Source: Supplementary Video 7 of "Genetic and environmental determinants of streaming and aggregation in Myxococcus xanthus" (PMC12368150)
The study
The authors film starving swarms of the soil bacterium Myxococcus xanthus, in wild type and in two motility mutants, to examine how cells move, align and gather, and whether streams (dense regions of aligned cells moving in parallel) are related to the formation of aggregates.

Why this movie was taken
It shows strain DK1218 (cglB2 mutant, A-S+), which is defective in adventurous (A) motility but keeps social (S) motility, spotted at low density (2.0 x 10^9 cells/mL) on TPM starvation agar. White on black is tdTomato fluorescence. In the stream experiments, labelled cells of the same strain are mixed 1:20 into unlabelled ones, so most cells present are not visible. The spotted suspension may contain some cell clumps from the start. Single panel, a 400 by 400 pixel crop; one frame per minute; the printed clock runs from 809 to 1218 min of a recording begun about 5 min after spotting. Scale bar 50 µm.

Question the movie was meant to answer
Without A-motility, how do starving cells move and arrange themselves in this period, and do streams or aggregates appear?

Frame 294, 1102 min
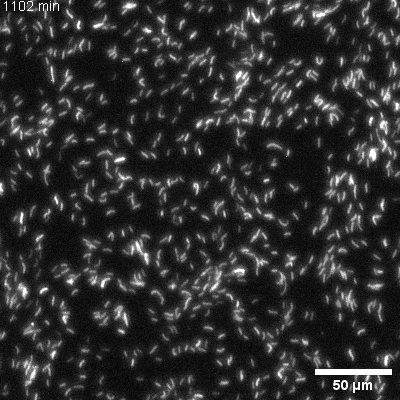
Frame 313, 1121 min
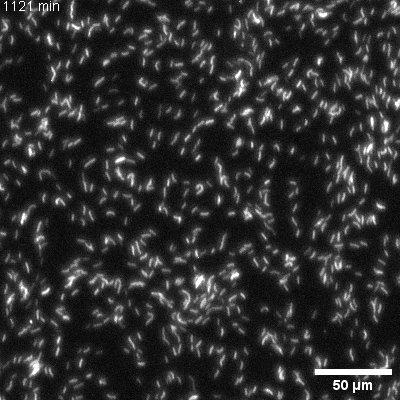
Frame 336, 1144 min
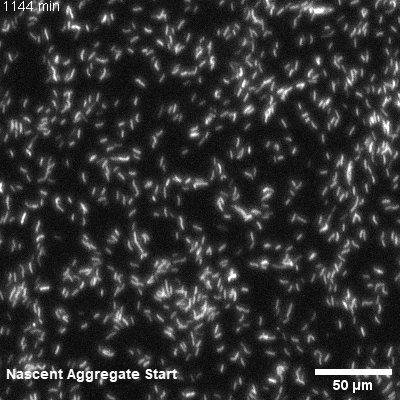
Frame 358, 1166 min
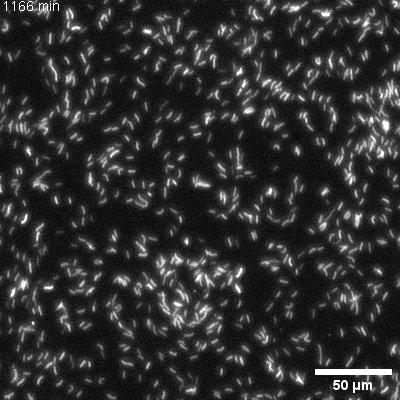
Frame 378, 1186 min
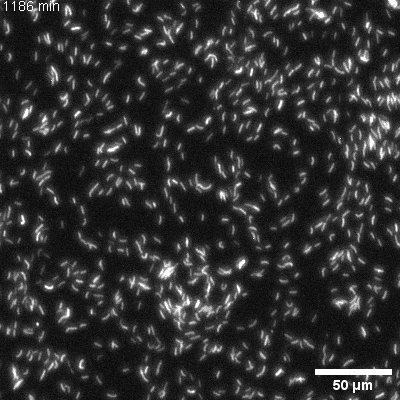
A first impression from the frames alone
The crowd loses its shared orientation as its density rises. Frames: at 1102-1108 min the rods form a dense, nearly parallel slanted patch. By 1121 min they point in many directions, while earlier measurements put labelled core density rising from about 1.4 to over 2 times the field average. It stays mixed through 1190 min at about 2.5 times. Established: packing motile rods in a layer normally favours alignment, and in wild type dense aligned streams are linked to gathering. Here density and alignment separate at the onset of the likely aggregate. Inference: without A-motility, pili may pull neighbours from all directions, or the patch may buckle or add a second layer. Losing order may be part of the jam that retains cells.

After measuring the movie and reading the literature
Crowding bacteria briefly align, then become disordered
At the one spot filmed where these starving mutant bacteria gather, the labelled cells lay roughly parallel for about half an hour and then pointed in mixed directions as the crowd thickened, but the same spot had been just as disordered earlier, and one wild-type gathering site also ends up disordered.

Packed motile rods usually line up. The first reader saw the reverse in a mutant left with pilus-driven movement: a dense, parallel patch became a jumble as an aggregate began. Only one such aggregate is available, and the two tests that would settle it, per-rod order and depth imaging, could not be done: per-rod detection failed in the crowd and the movie has no depth.

The event is there. A window following the crowd has order 0.55 at frames 282-293, 0.36 at 313-318 and 0.20-0.26 at 341-382, while density rises from 2.3 to 3.1 times the field mean. By eye the slanted patch gives way to mixed directions. The change is slower than described: at clock 1121 min order is only back at the field's typical level, and it is lowest about 30-45 min later. Of 339 tracked dense spots 1.5% lose as much at the finer scale, but 7.7% at the coarser one, with windows chosen afterwards. Synthetic rods show overlap blur is too small to explain it, and focus is steady.

Its meaning is limited by what came before. At frames 51-100 and 241-269 the same site scored 0.19 and 0.27, at about twice the average density. Alignment was a half-hour episode. Over the whole movie order and density are uncorrelated (r = -0.06).

Nor is the event tied to missing A-motility. Of three wild-type aggregates measured, the low-density one ends below nearly all of its field (0.51 to 0.15), but more than half of that fall came before it thickened, so it is not a copy of this event. The two high-density ones stay at or above the field level. Disorder is thus neither unique to the mutant nor general to aggregates; a difference in frequency between strains is untested.

The best account is turnover of a short-lived alignment as rods gather from several sides, perhaps in layers. Those mechanisms are inference, as is any pulling by pili. Disorder as the cause of jamming has unfavourable timing: density rose most while order was at or above the field median.

The source paper reports aggregation without streams in this strain. Its Figure S6A shows nearly flat alignment over 50 zones, S12 only density thresholds; neither follows order inside an aggregate. The nearest published work ties breaks in alignment to accumulation and new layers in A-motile colonies. What is left is one small A-S+ example. Measuring per-cell order and density with z-stacks across the authors' other A-S+ aggregates would decide; if most stay aligned, this case is chance.

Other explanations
1. Chance fluctuation, or regression to the mean after a brief aligned episode (about 30%). For: one site; windows chosen post hoc; same low order at frames 51-100 and 241-269; whole-movie r -0.06; 7.7% of tracks fall as much at sigma 24. Against: 1.5% at sigma 12; order averaged low over 42 frames.
2. Blur from more overlapping rods as sole cause (about 5%). For: O falls a little with density in synthetic images. Against: far too small; mixed directions visible by eye.
3. Pili pull from all sides because A-motility is missing (about 5%). For: DK1218 keeps pili; two high-density wild-type aggregates stay ordered, so a strain difference is not excluded. Against: wild type at the same spotting density also ends disordered. Pili untested.
4. Loss of order causes the jam. Untested; timing is unfavourable, since the steepest density gain (frames 290-313) came while order was at or above the field median.
5. Overlapping layers, each aligned. Not excluded; needs z-stacks.

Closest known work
Nearest, opened in passages: PMC11754464: layers form at +1/2 defects, where local nematic order breaks and cells accumulate; same link of disorder and accumulation, but in A-motile colonies, with the defect before the layer and no A-S+ strain in its list. Left as new here: one A-S+ aggregate followed from aligned to mixed. PMC12368150 (source, opened): same movie; zone-averaged alignment only. PMC10654071 and PMC7363006 (passages read): per-cell alignment and density as cues around aggregates; passages read do not plot loss of order inside, and A-S+ was not seen there. PMC3531287 (passages read): mounds modelled with tangentially oriented circulating cells; other stage and strain. PMC11496945 (opened; search words gave no match). PMC4550276 (abstract only): collisions align cells.

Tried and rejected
Per-rod segmentation: found almost no rods inside the crowd. First synthetic calibration used too few rods; repeated with density set from single-rod brightness, about 750 rods in field. Full-resolution order maps gave no output; redone on 4 px blocks. Focus, clipping, repeated frames checked. General density-order trade-off across the field: rejected. My earlier claim that wild type low density shows the same event more strongly: withdrawn, since much of its fall preceded densification, and its sharpness index fell slightly (0.295 to 0.272), so mild blur may add to its late value. Right-edge patch as a counterexample: weak, since it stays aligned (0.52) only up to density 1.7, far below the crowd's 3.

